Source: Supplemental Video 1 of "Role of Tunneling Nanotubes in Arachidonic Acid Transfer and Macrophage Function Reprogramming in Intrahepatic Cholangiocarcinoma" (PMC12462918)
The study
The authors co-culture human HuCC-T1 bile duct tumour cells with macrophages derived from the human THP-1 monocyte line. They ask whether tunneling nanotubes (TNTs; thin, actin-based cell-to-cell bridges) occur between the two cell types and what role they might play.

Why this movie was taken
It belongs to the basic description of contacts between the two cell types in live co-culture. Single-panel time-lapse confocal microscopy with a transmitted-light image underneath. Tumour cells are labelled with DiO, a lipophilic dye (green); macrophages express mCherry (red); nuclei are stained with Hoechst 33342 (blue). No inhibitor is mentioned. White arrows are drawn on the frames; the paper uses such arrows to mark TNTs. Scale bar 5 µm; the printed clock runs from 0 to about 23 min 7 s. The file is identified from its caption; the companion DiO movie (Video 2) has the same labelling, so a swap cannot be fully excluded.

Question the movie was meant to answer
What physical contacts, if any, are there between tumour cells and macrophages, and how do they behave over time?

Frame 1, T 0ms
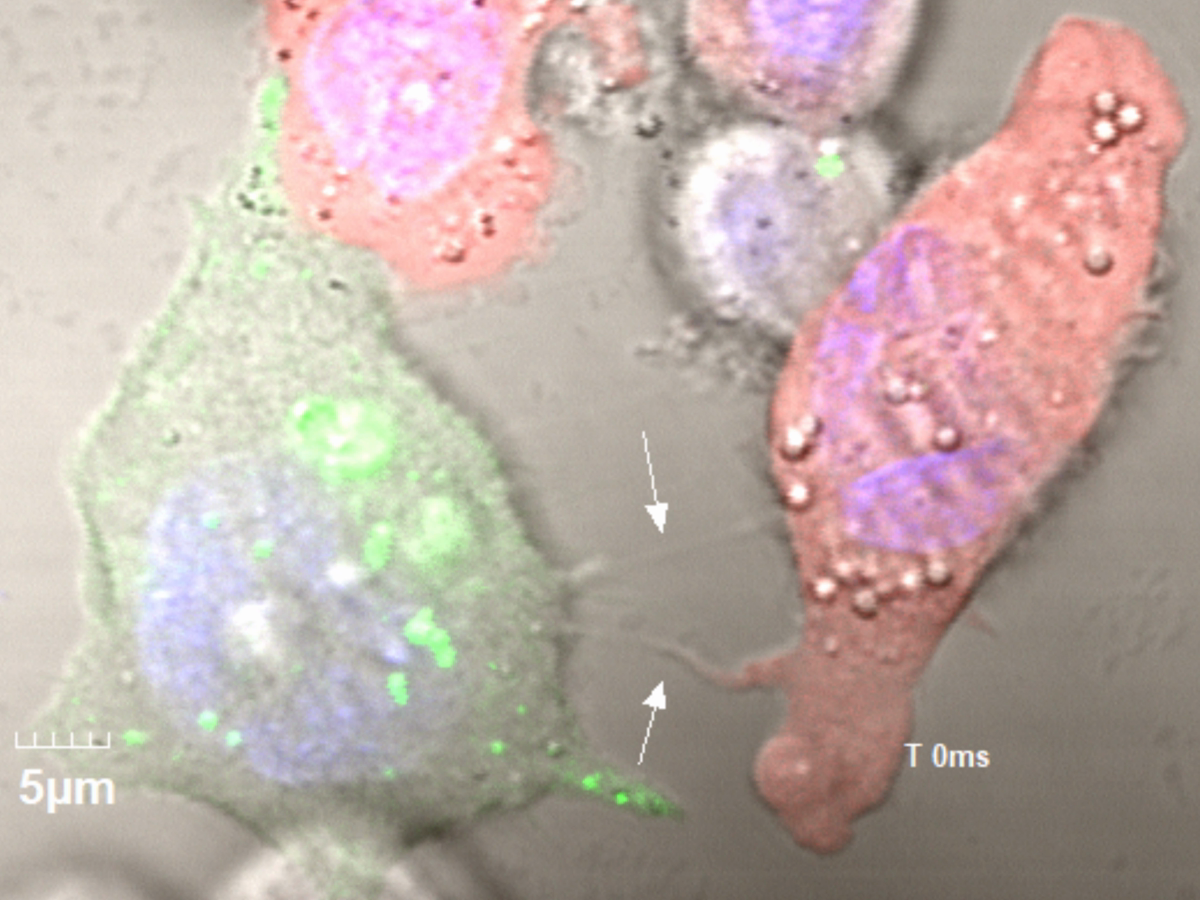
A HuCC-T1 tumour cell and a THP-1-derived macrophage lie about 12 µm apart, apparently already linked by two thin processes (arrows). The tumour cell is broadly spread, and its DiO is concentrated in puncta and larger bodies near the nucleus, as expected once a membrane dye has been internalised into endosomes and lysosomes. The macrophage is elongated, with mCherry throughout its cytoplasm, a folded or lobed nucleus and many refractile droplets or vesicles.

The two links differ. The lower one rises from a tapering, mCherry-containing base on the macrophage, so the macrophage probably built at least that part; it thins toward the tumour cell. The upper one is straighter and fainter, with no obvious label, and lines up with a short projection at the tumour cell margin, so its origin is unclear. Between them the tumour cell also puts out a fan of finer, shorter strands that fade within the gap, so not every thread here is a bridge.

In macrophages, TNTs are actin-containing bridges that run above the substrate, can be curved or branched and can carry membrane vesicles (PMC5561213). They form when a protrusion reaches a neighbour, or when touching cells move apart. Filopodia or retraction fibres could look similar here, and one frame cannot show open continuity or transport. A second macrophage lies directly against the tumour cell, so contact is not only by thread.

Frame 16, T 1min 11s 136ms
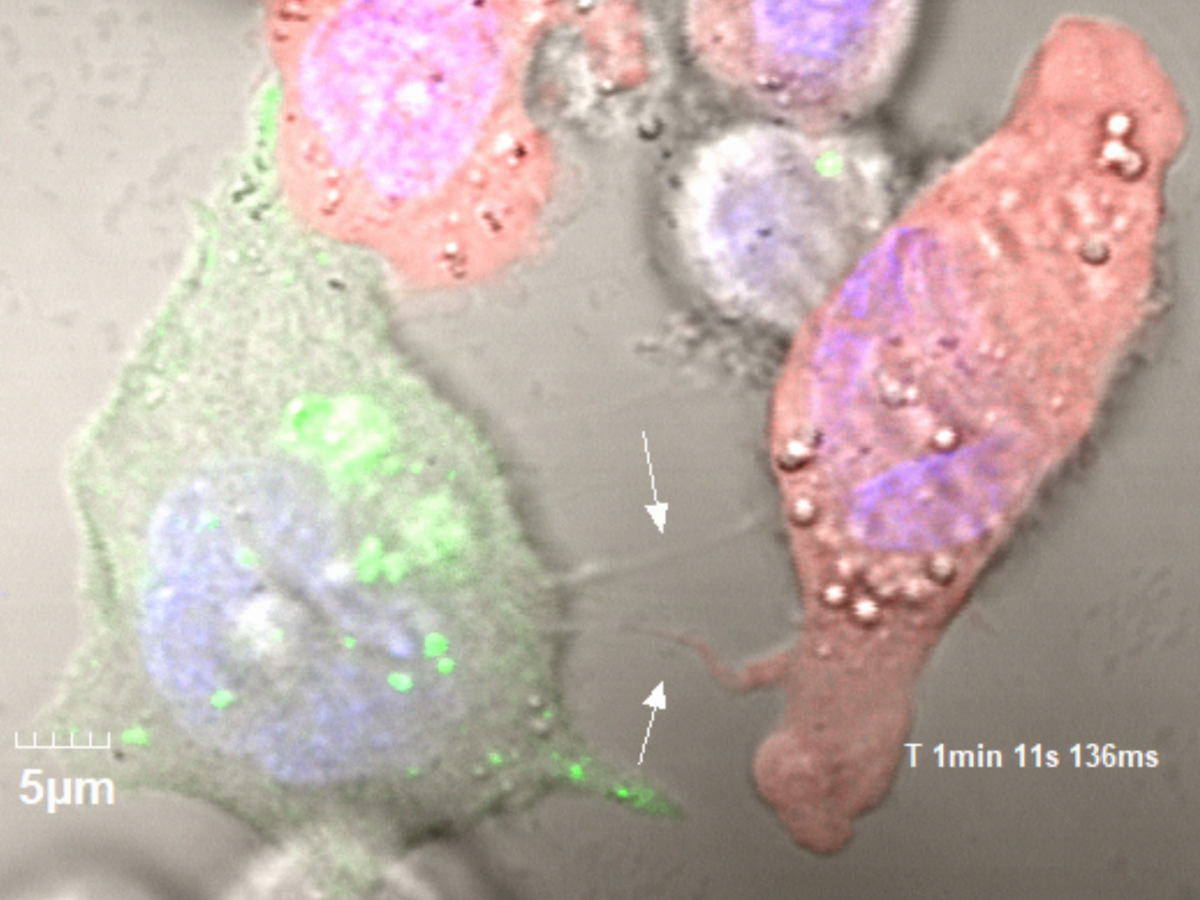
Both links outlast this first minute while the two cell bodies barely move, so the gap is neither stretching nor closing. The upper one can now be followed almost without a break from the tumour cell margin to the macrophage. It may have thickened or straightened, but a slight shift into focus would look the same. The lower one bends more sharply near its mCherry-containing base. A tightly pulled thread would be straight, so this part is probably slack, or being bent by actin activity at its root. Very faint extra strands may also cross the gap above the upper link.

Traffic inside the cells is faster than any change in their outlines. The tumour cell's DiO-positive bodies regroup beside the nucleus, and a cluster breaks into separate spots, consistent with endosomes and lysosomes moving on microtubules. The macrophage's droplets mostly jostle in place. No DiO spot is seen entering either link, so transfer remains untested.

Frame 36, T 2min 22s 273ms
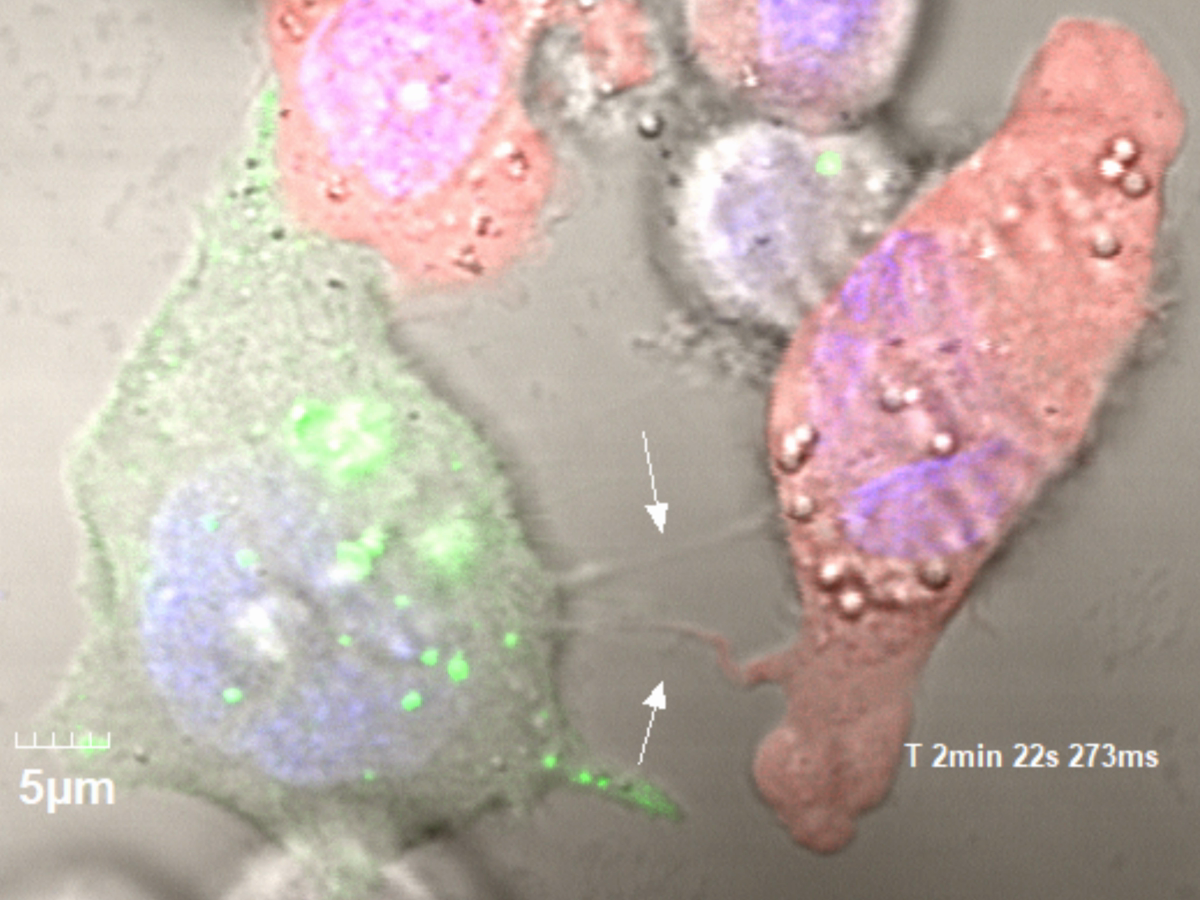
The two bridges hold for a second minute, across a gap that has not changed. The upper one keeps its course, while the lower one changes shape only at its mCherry-containing root, where the kink sharpens but both ends stay put. That supports slack or local actin bending rather than a tether under strong tension. Persistence alone still does not show that either bridge is open-ended.

The tumour cell's DiO-positive compartments keep rearranging. Part of the perinuclear cluster draws into a tighter group and the spots over the nucleus separate. One spot near the far edge appears to shift about 2 µm outward within one 36 s step and then stop, as in stop-and-go microtubule transport. Another appears about 2–3 µm inside the margin, near the lower bridge; it may have been transported there or simply entered the focal plane. Spots also reposition in the tumour cell's free-ending spike, so its narrow extensions can hold vesicles, but no DiO spot is visible inside either bridge.

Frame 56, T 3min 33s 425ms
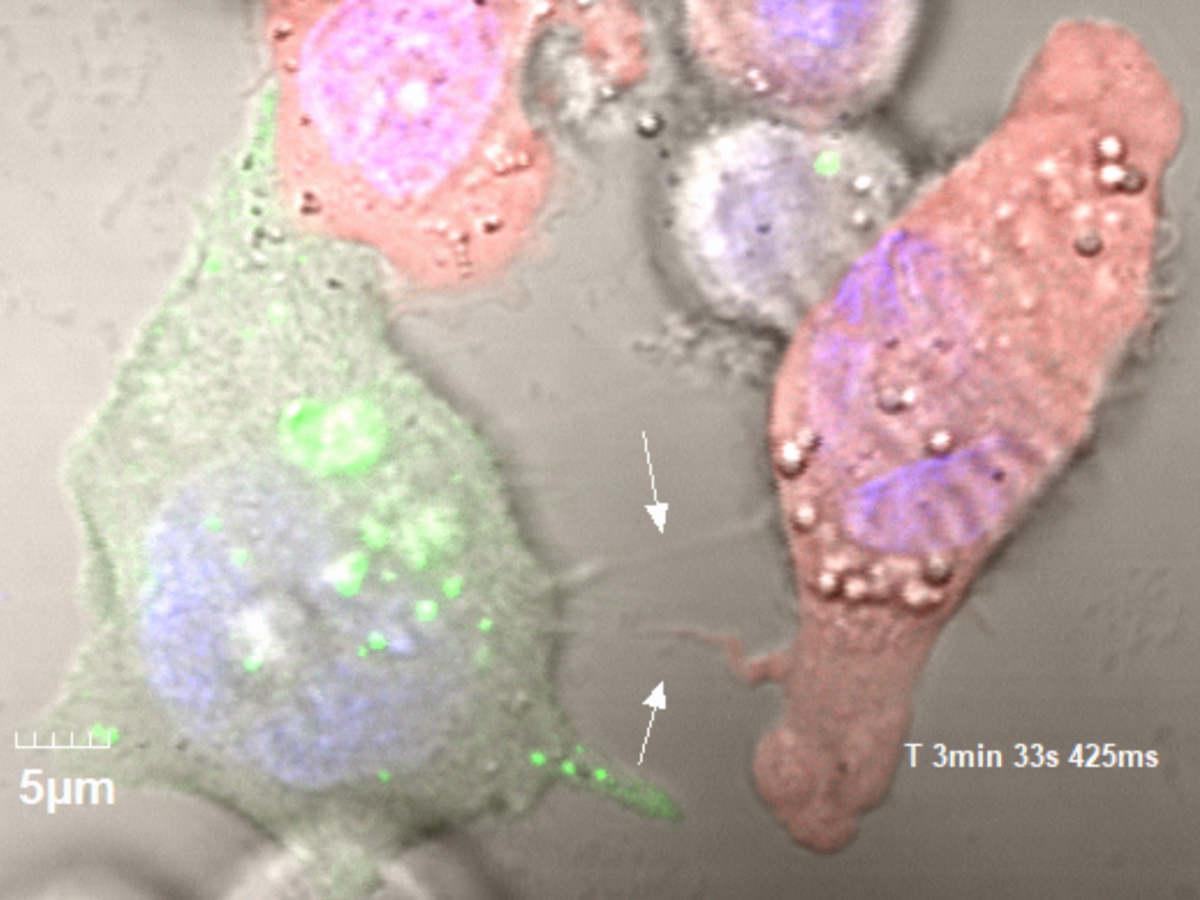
The two bridges now begin to look different. The upper one still spans the unchanged gap, but the tumour-side part of the lower one has faded until it is hard to follow to the tumour cell. At the macrophage end the kink has steepened into an abrupt step of nearly 2 µm, beyond which faint mCherry continues along the thread, so the macrophage's protrusion has not retracted. The thin stretch may have tilted out of focus or come loose; with no clear free end or recoil, a break cannot be claimed.

Inside the tumour cell, the DiO-positive compartments move mainly away from the bridges. Spots low over the nucleus give way to a pair nearer the juxtanuclear cluster, about 4 µm away if they are the same bodies, and the pair then separates. The spot near the lower bridge ends about 1.5 µm farther inward, so it was probably not heading for export. The diffuse cluster resolves into grains while the largest body rounds up, probably through endolysosomal sorting or rearrangement. No DiO spot is seen in either bridge.

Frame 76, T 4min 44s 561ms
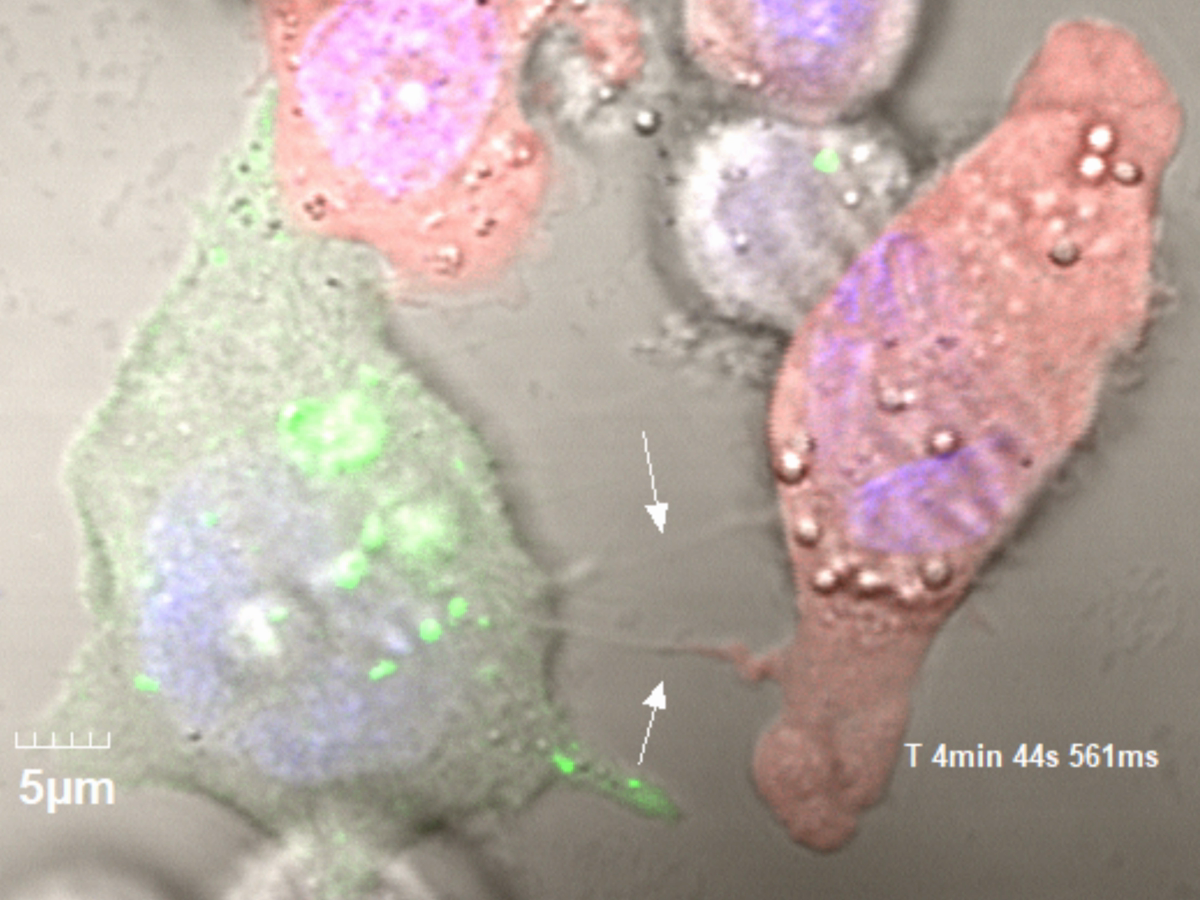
The lower bridge can again be followed from the tumour cell margin to the macrophage, so its earlier fading was probably a tilt out of focus rather than detachment, though rapid reattachment cannot be excluded. In the first 36 s step its mCherry-containing root loses most of its kink, the thread runs straighter, and the root becomes a tapered cone reaching about 4 µm from the macrophage, roughly 1 µm farther than before. The gap does not change over this minute, so the macrophage has probably remodelled the root and let cytoplasm into it; a change in tilt could contribute. The upper bridge now fades midway, with its two ends still in place, so neither fade is good evidence of a break.

In the tumour cell, a DiO-positive body at the far side from the bridges appears to move about 3.5 µm inward within one 36 s step and then stay near the nucleus, consistent with a burst of microtubule transport if it is the same body. Spots in the free-ending spike regroup, and the macrophage's upper droplets shift by about 1 µm. No DiO spot is visible in either bridge.

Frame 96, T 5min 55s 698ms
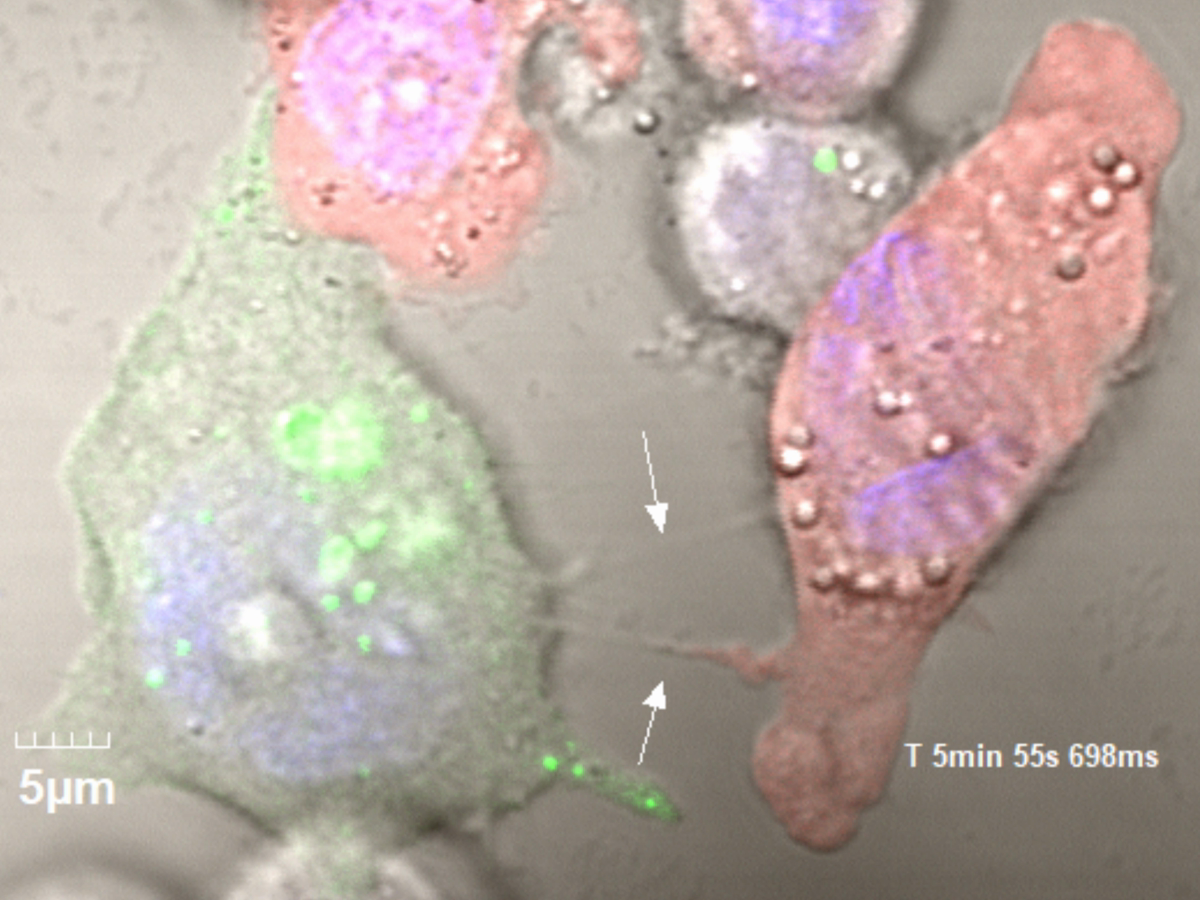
The two bridges persist across an unchanged gap, and the lower one now seems stable. Its thin stretch stays followable and its mCherry-containing root keeps the straighter shape it took a minute ago, so the macrophage's remodelling has probably settled for now. The upper bridge remains faint midway with both ends in place, most likely a matter of focus.

Traffic in the tumour cell again leads away from the bridges. DiO-positive spots near the bridge-facing margin first shift about 3 µm within the cell, then are gone by the next 36 s step as several spots appear beside the juxtanuclear cluster. If these are the same bodies, they moved roughly 6–7 µm inward, as dynein-driven endosomes and lysosomes could; focal exchange is the alternative. In the free-ending spike, the spot at the base resolves into two, while others remain near the tip. The macrophage's upper droplets regroup by about 1 µm.

No DiO spot is visible in either bridge. A rounded cell against the macrophage holds one DiO-positive body, already present before this interval and of unknown origin.

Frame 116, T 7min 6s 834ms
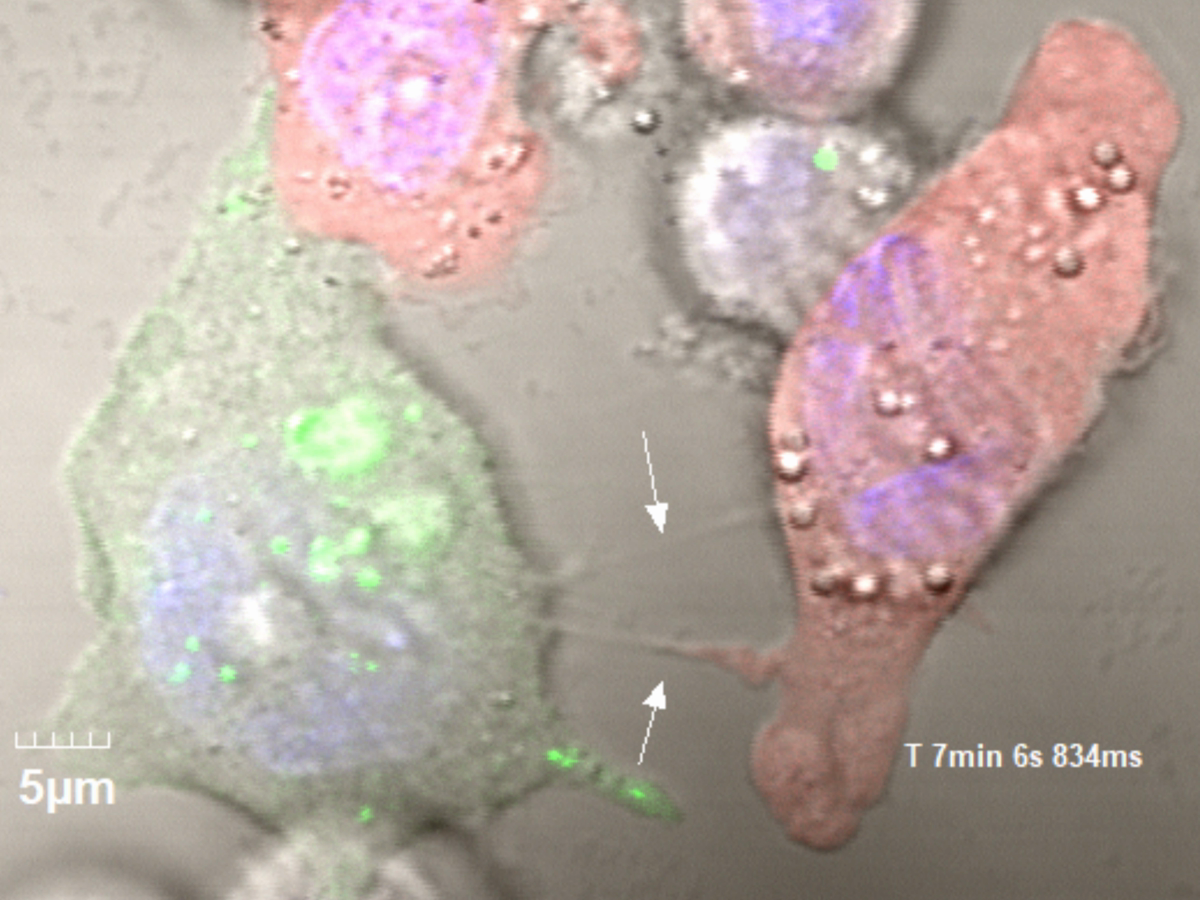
The macrophage and tumour cell stay connected by both bridges for another minute, although the cells have not been quite still. Since the start the tumour cell's bridge-facing margin has drawn back by about half a micrometre and the gap along the upper bridge has widened by a similar amount, yet neither bridge shows recoil. This slow widening probably helps keep the lower thread straight. The macrophage's mCherry-containing root keeps its tapered shape over this minute. The upper bridge is still faint midway.

The tumour cell keeps sorting its DiO-positive compartments. Beside the juxtanuclear cluster, two large bodies first draw together as smaller spots near them disappear, then the group opens into several bodies by the next 36 s step. This could be tethering and separation of endolysosomes; fusion and fission cannot be distinguished from crowding at this resolution. A spot newly visible over the far side of the nucleus appears to shift about 2 µm, and another near the base may move about 2.5 µm toward the edge, so traffic is not only inward. The ragged spot outlines make apparent splitting over the nucleus and regrouping in the free-ending spike unreliable.

The macrophage forms a small fold on its far edge, probably a membrane ruffle. No DiO spot is visible in either bridge.

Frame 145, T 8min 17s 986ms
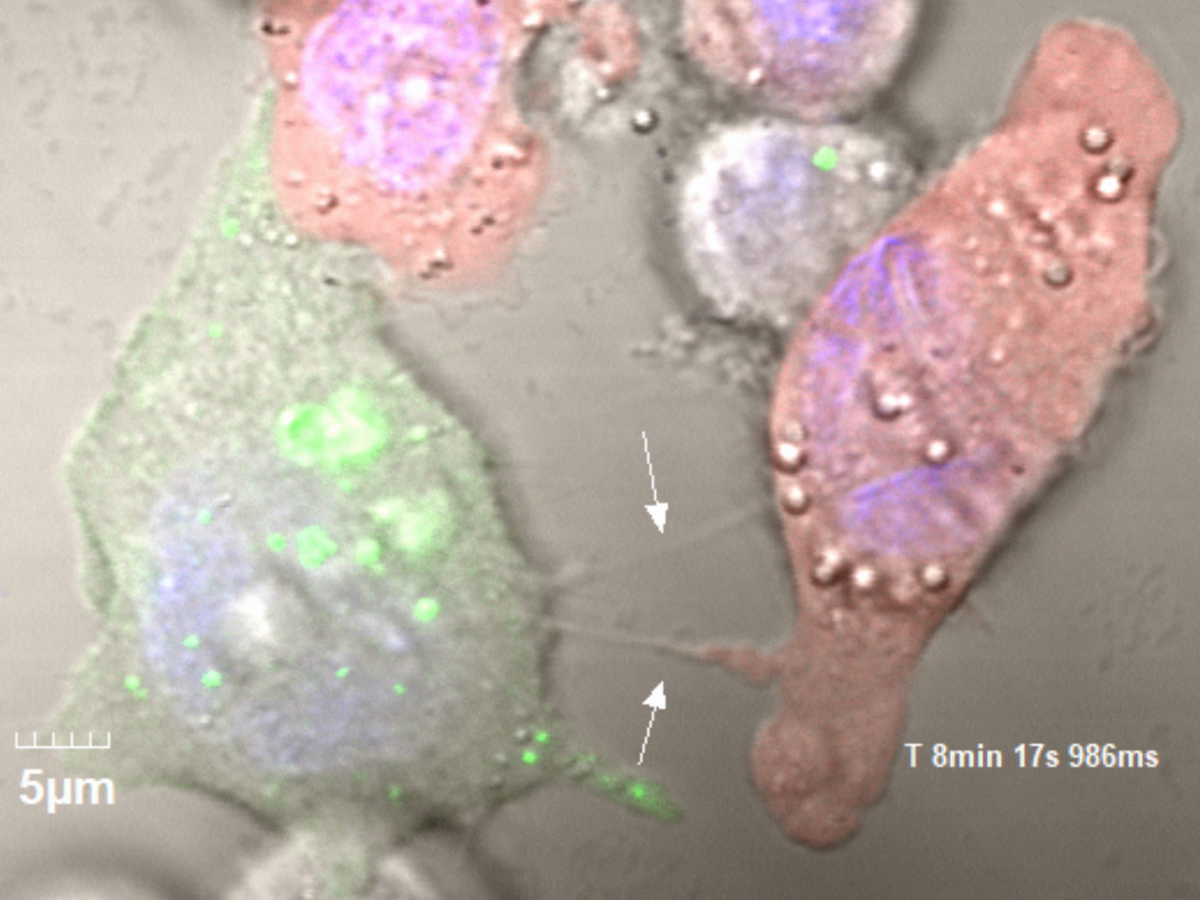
The two cells remain joined by both bridges, and the upper one can again be followed almost from the tumour cell margin to the macrophage. Its return along the same path, with both ends unmoved, supports focus rather than breakage as the cause of its earlier fading.

DiO-positive compartments in the tumour cell now travel both ways. A body beside the juxtanuclear cluster appears to move about 3 µm toward the bridge-facing side within one 36 s step, then pauses, still several micrometres short of the margin. Another appears to shift about 2.5 µm toward the far edge. Neighbouring bodies press together, then separate again, which favours transient tethering over complete fusion. At the base of the free-ending spike, one elongated spot gives way to two lying about 1 µm farther inward, so material there is probably returning to the cell body.

The macrophage's upper droplets regroup by about 1 µm, mostly in the second step. No DiO spot is visible in either bridge.

